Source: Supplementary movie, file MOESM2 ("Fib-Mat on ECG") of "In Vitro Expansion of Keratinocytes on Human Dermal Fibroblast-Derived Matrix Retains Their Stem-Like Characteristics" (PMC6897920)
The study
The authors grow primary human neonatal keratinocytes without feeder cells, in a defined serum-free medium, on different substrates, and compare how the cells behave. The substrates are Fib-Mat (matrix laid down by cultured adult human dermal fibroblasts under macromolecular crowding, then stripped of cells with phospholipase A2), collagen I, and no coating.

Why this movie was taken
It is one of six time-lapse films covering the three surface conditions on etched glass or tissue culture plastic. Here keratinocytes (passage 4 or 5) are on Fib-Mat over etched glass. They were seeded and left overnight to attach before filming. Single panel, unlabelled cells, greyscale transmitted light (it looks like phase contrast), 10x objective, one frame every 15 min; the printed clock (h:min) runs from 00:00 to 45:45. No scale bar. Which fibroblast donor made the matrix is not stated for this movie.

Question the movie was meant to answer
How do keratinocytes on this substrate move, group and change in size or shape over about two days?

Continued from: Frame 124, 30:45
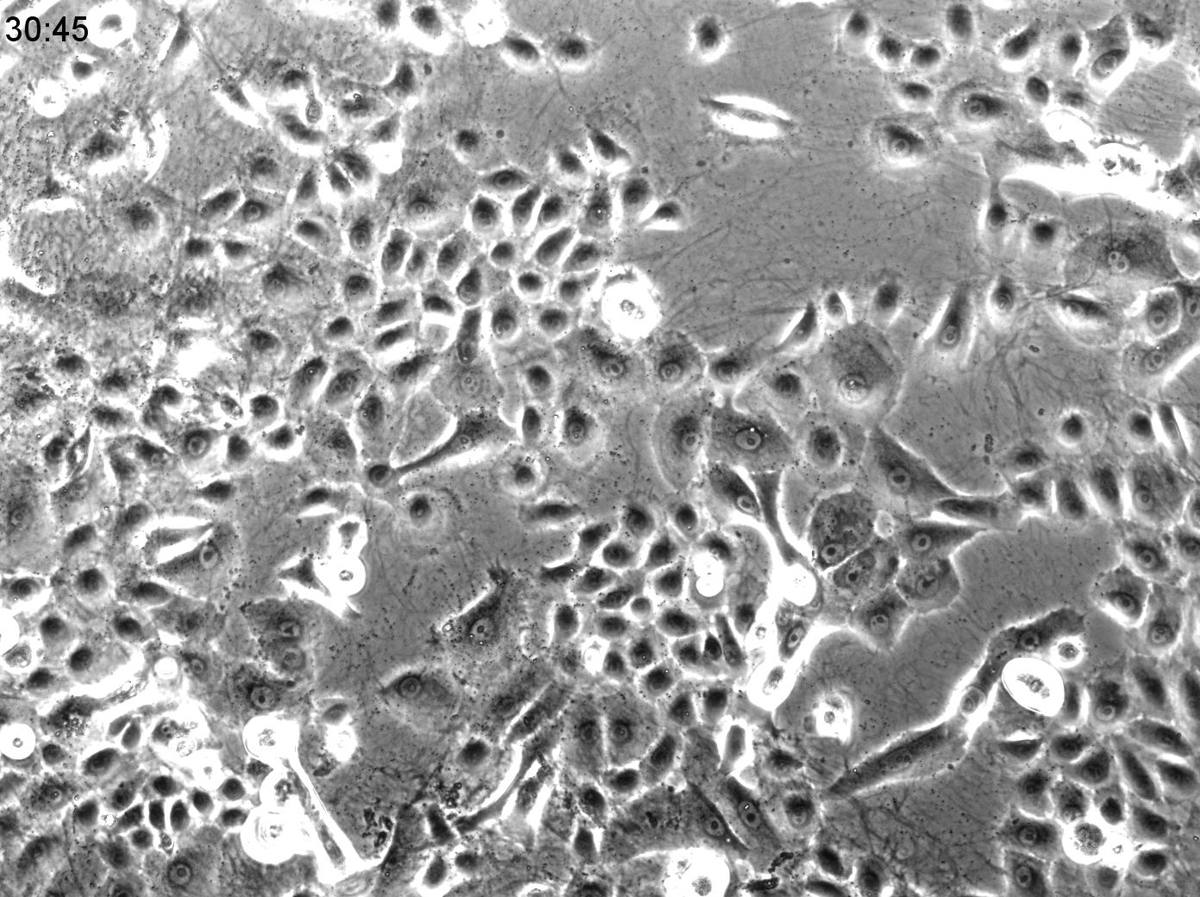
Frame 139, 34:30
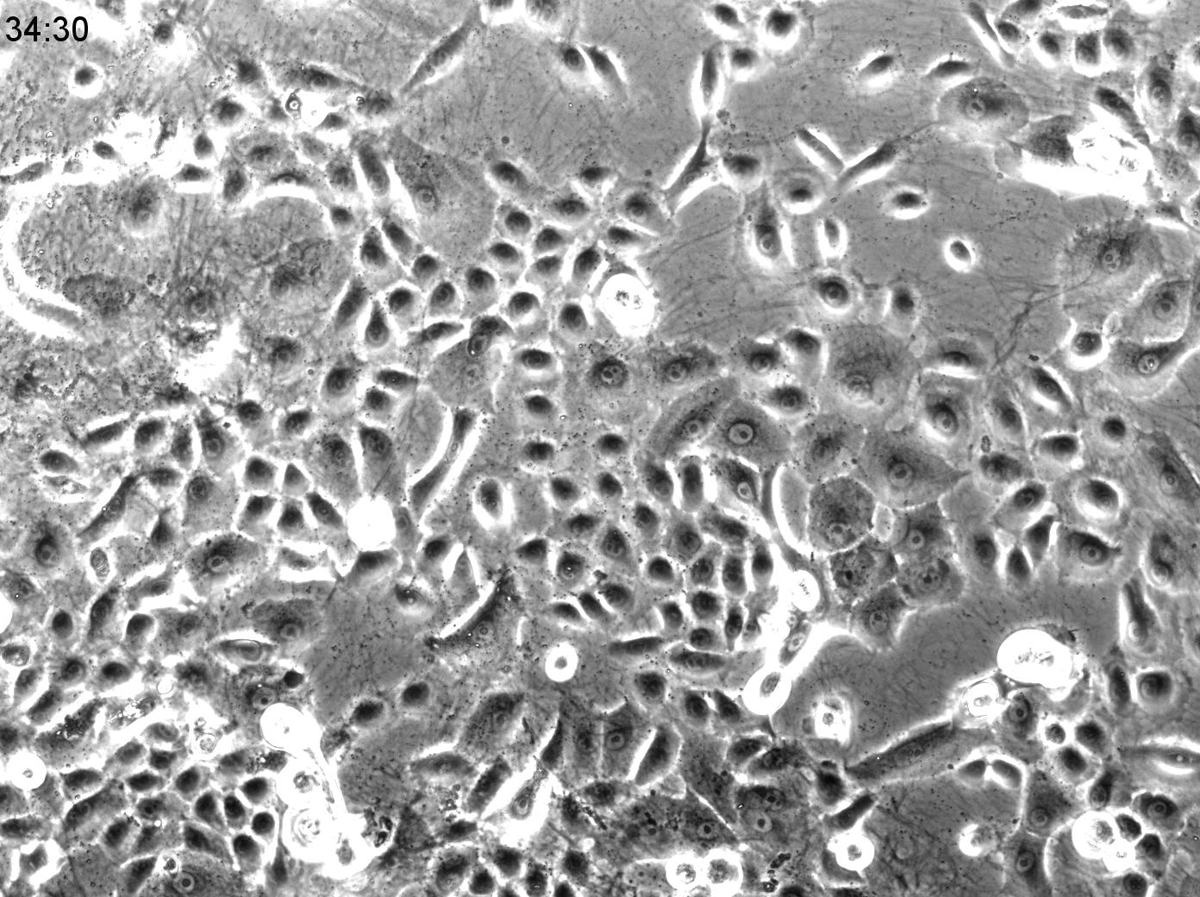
The small keratinocytes are spreading into the remaining open matrix from several sides, probably crowded out by division and drawn along by neighbours. From the central patch a file reaches upward by 32:00 and, by 32:30, a long stretched cell links it to the top group, still joined at 34:30. Small cells leave the right-hand group's upper edge and scatter there singly, while the narrow file to the far-right cells broadens into a loose sheet. At upper left, small cells depart from around large flat cells that barely shift, again fitting low motility for many enlarged cells.

The lobed body I left undecided at 30:45 becomes two small, flattened cells by 31:30 that stay close together, so division is now much likelier than death.

The contracted many-armed body was at least two cells: by 31:30 a bright round one has passed onto the neighbouring stretched cell, while the other rounds by 32:00 and appears to respread by 34:00, so its contraction was reversible.

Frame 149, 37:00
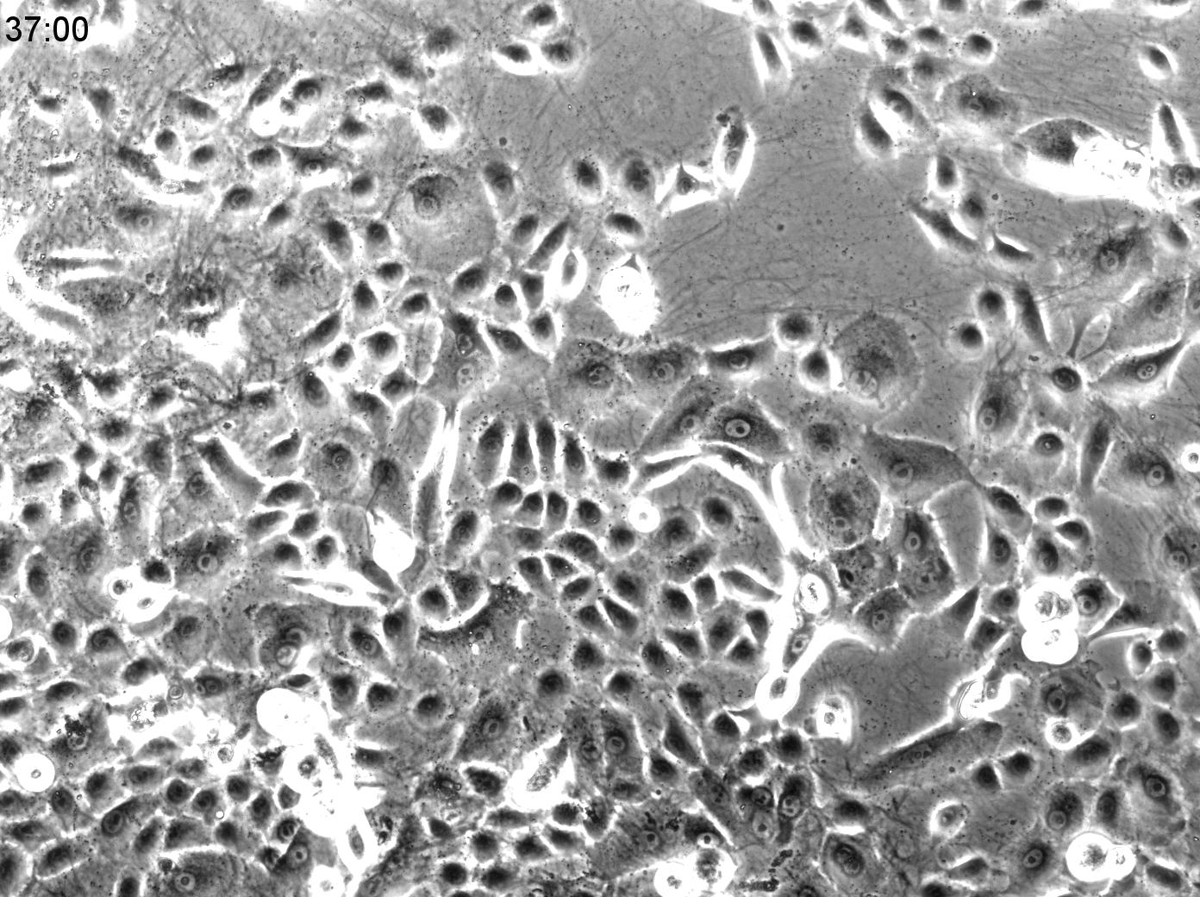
The small keratinocytes keep dividing and filling space within the central network, but their advance into the upper clearing proves temporary. Cells that were scattered singly there line up into files by 35:15, then move off toward the top and far-right groups, leaving most of that matrix bare by 36:15. The link to the top group parts by then, one end drawing up into an angular body, so traction again probably outmatched a thin cadherin contact. My earlier picture of crowding pushing cells steadily outward was too simple.

Near the central patch's lower edge, two round cells each give way to a close pair, one by 35:15 and the other by 35:45, probably through division. Incoming cells close most of the bare patch to their left by 37:00, while neighbours above line up side by side.

The flat cells in the right-hand group barely shift as small cells stream past. One draws out a pointed end toward a departing neighbour, suggesting a strongly anchored cell being pulled at its junction.

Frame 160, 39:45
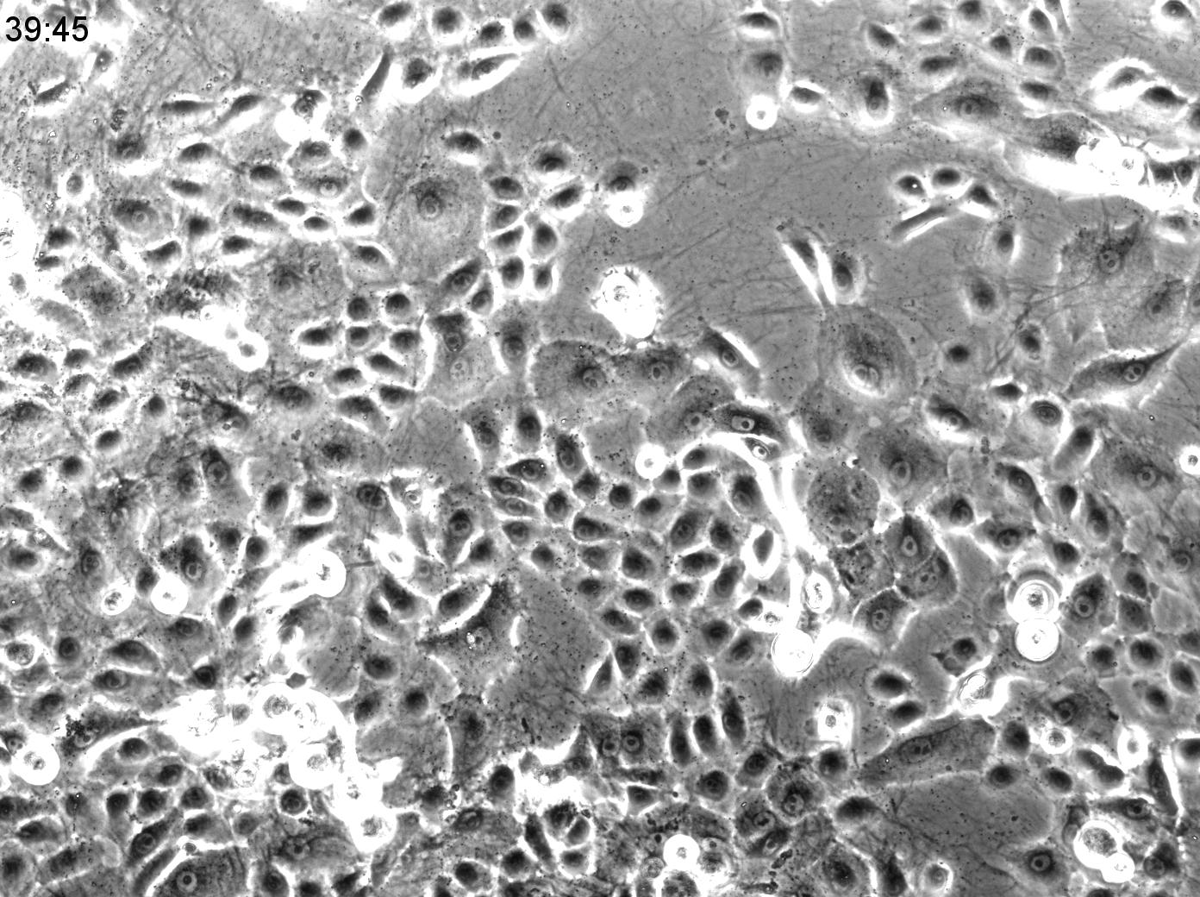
The small keratinocytes are packing tightly behind the upper clearing while at least one probably divides below. Beside a flat cell that hardly moves, cells scattered along the central patch's edge gather into a compact double row. In the open matrix near the lower-right cells, a cell is round at 38:45 and two small cells lie side by side there by 39:45, so division is likely.

In the clearing, the elongated cell leaves the angular one at the patch edge, crosses open matrix and reaches the top group by 39:45, another exchange between groups.

Tension is released elsewhere. The long spindle left of the central patch shortens by 39:15 and loses its stretched form by 39:45. The bright bridging body draws in its lower end while its upper strand holds, probably through unequal anchorage. The pointed flat cell in the right-hand group becomes blunt again, supporting a reversible pull.

Bright, weakly spread cells regroup rather than simply disperse. A mass left of the central patch separates into rounded bodies by 39:15, while the largest mass, near the lower left, joins a neighbouring bright cluster by 39:00, suggesting piled, loosely attached or dying cells that stick to one another.

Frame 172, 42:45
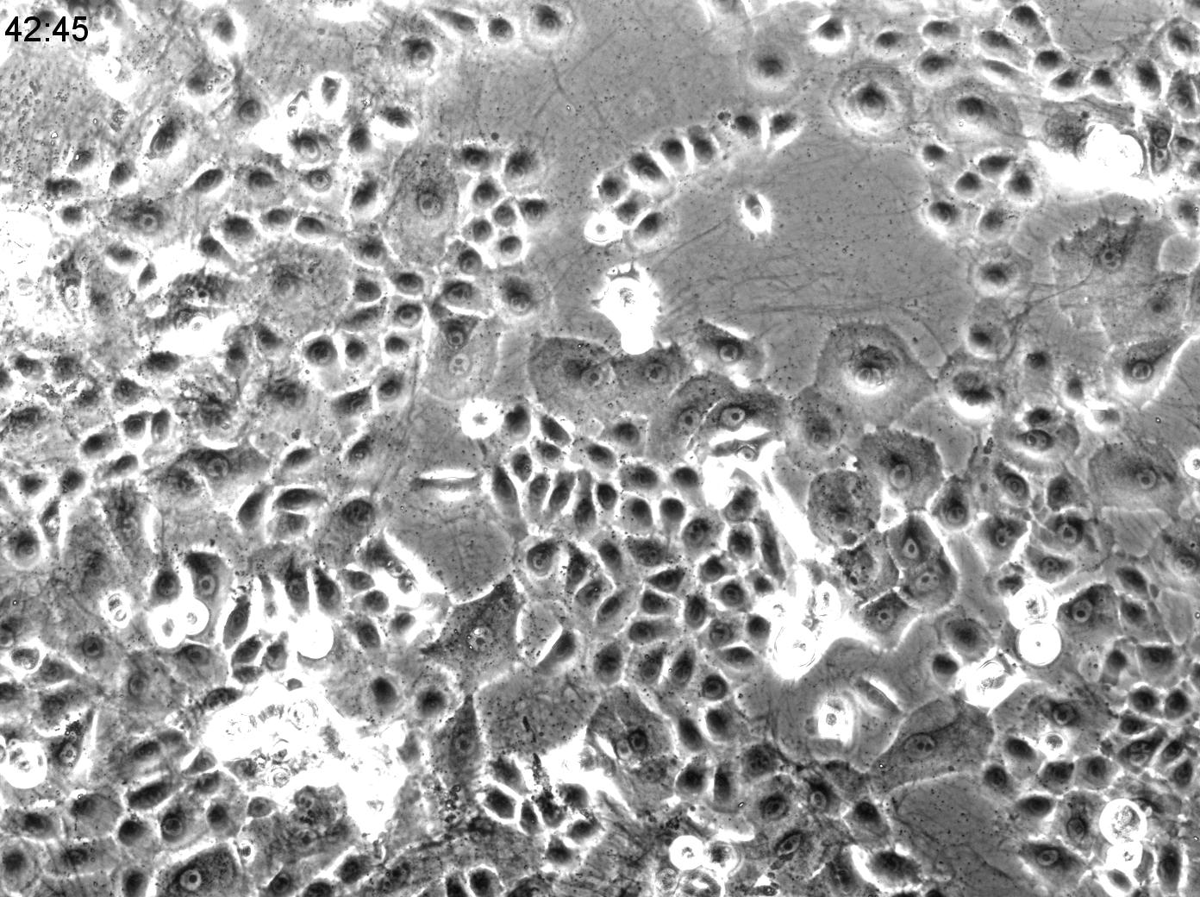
The small keratinocytes re-enter the upper clearing and divide there, so their earlier retreat did not mean this matrix was unsuitable. Elongated cells cross it singly or in pairs from 40:45, then by 42:15 line up side by side in a curved file that persists at 42:45. Probably cadherin contacts gather these migrating cells while each keeps its own integrin grip. Near the clearing's right side, an isolated cell is round at 40:45, two-lobed at 41:15 and two cells by 41:45: a convincing division.

As the narrow cells above it depart, the large flat cell below the clearing spreads a broad, even rim around a nearly fixed nucleus, suggesting renewed lamellipodial spreading without migration.

Left of the packed central patch, cells bunch into bright parallel forms at 40:45, then leave a straight, stretched edge beside widening, apparently open matrix. Actomyosin tension probably draws this margin back, while the neighbouring cobblestones stay tight.

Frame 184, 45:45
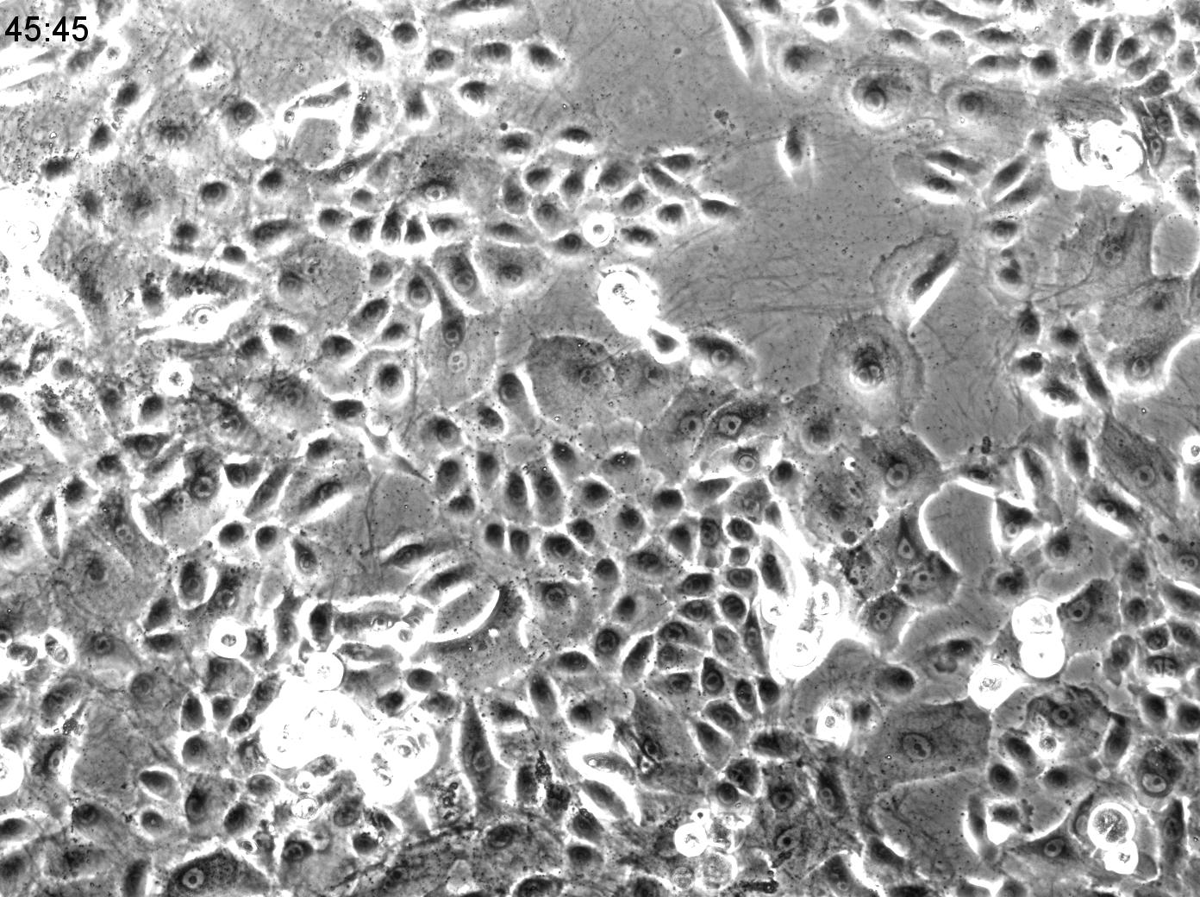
The small keratinocytes end the movie still motile and dividing, with groups that keep exchanging members, but they now move less. The typical displacement of a cell body between frames is under half that of the first three hours, probably because more neighbours restrain each cell, and because more of the cells are large and flat.

The curved file in the clearing joins the patch to its left by 43:45 and becomes a compact cluster by 45:45, probably as cadherin contacts spread; cells at its far end peel away, one reaching the top group and another left alone. The clearest view yet of crawling comes from a cell leaving the right-hand side after 44:45: by 45:45 it advances over open matrix behind a broad fan with a straight, bright rear, probably an actin-driven lamellipodium with contraction behind. The large flat cell below it hardly moves.

At the packed central patch's left edge, a round cell at 43:45 is two by 44:15, and they stay together, supporting division. Elongated cells then re-enter the adjoining bare area and line up, so that retreat was also temporary. Near the right-hand group, another gap opens with smooth, concave margins, suggesting tension along the surrounding cells. After two days, small motile cells still predominate among fewer large, mostly stationary ones.

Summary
Human keratinocytes live here on fibroblast-derived matrix, where integrin traction probably competes with cadherin adhesion. From the start, small cells crawl vigorously, joining and leaving files within about an hour (03:00–11:30). Thin links stretch and snap, as at 08:00 and 09:45–10:00, consistent with actomyosin tension beating weak contacts.

From about 14:45 the groups enlarge and pack into cobblestone patches, some transient. Isolated cells divide clearly at 15:15–15:45, 21:30–22:00 and 40:45–41:45, and another divides within a forming bridge by 23:00. Proliferation therefore contributes to a roughly 1.7-fold rise in cell bodies, although cells also enter from outside the field. As the culture fills, movement slows: the typical 15-minute step in the last three hours is under half that of the first three. Cohesion stays local: links between groups keep opening, and the upper clearing is entered, largely vacated by 36:15, then re-entered from 40:45.

Large flat cells mostly hold their place while small ones stream past, but some stretch, shorten or move away (09:15, 14:45). Some round cells divide; others stay round for hours, alone, enclosed by neighbours, occasionally carried by one, or piled into growing bright masses.

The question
Partly answered. Small cells migrate singly and in files throughout (a fan-shaped crawler, 44:45–45:45), but ever more slowly. They group dynamically, going from loose chains at 00:00 to a network at 17:30 and broad but gapped patches at 30:45 and 45:45. Small, compact cells still predominate at the end, but more large flat cells are evident than at the start, so size is not simply maintained. Shape changes are often reversible as cells stretch, round up and respread.

Automated counts of dark cell bodies are rough (about 210 rising to 360), and without a scale bar or measured outlines I cannot give true speeds or size proportions. The companion uncoated etched-glass film, measured the same way, holds about a third as many cells, multiplies by a similar factor and also slows, so slowing and growth by themselves are not specific to Fib-Mat. The difference in number is already there at the first frame, so it may reflect attachment or seeding. One field of each cannot settle the cause.

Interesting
1. Large flat cells hold still beside stretched neighbours and gaps (28:15, 37:00, 42:45). The nucleus of the one below the upper clearing moves only about half a small-cell length in 15 hours. They may act as mechanical anchors, perhaps while differentiating or senescing: in other work keratinocyte stem-cell colonies are the more locomotive ones (PMC6904747), and senescent cells enlarge and flatten (PMC11204155). Confidence: moderate for low motility, low for cause. Test by tracking with traction-force microscopy, then staining for vinculin, involucrin and senescence-associated β-galactosidase.

2. One round cell stays still until a spread neighbour arrives, then travels several cell lengths with it (13:00–14:45), yet another touched in the same way at 20:00 barely moves and stays round. Bright masses grow by 45:45. This could be carriage of dying cells, engulfment or early stratification. Confidence: moderate for carriage in the first case, low as a rule and for fate. Test with live death dyes, membrane labels and confocal imaging.

3. Matrix strands in the upper clearing keep their pattern and positions from 08:15 to 45:45 despite repeated traffic. Cells may grip without much remodelling, so retreat need not reflect lost matrix. Confidence: moderate at this resolution; finer changes would be invisible. Test with labelled fibronectin, collagen second-harmonic imaging and protease inhibition.

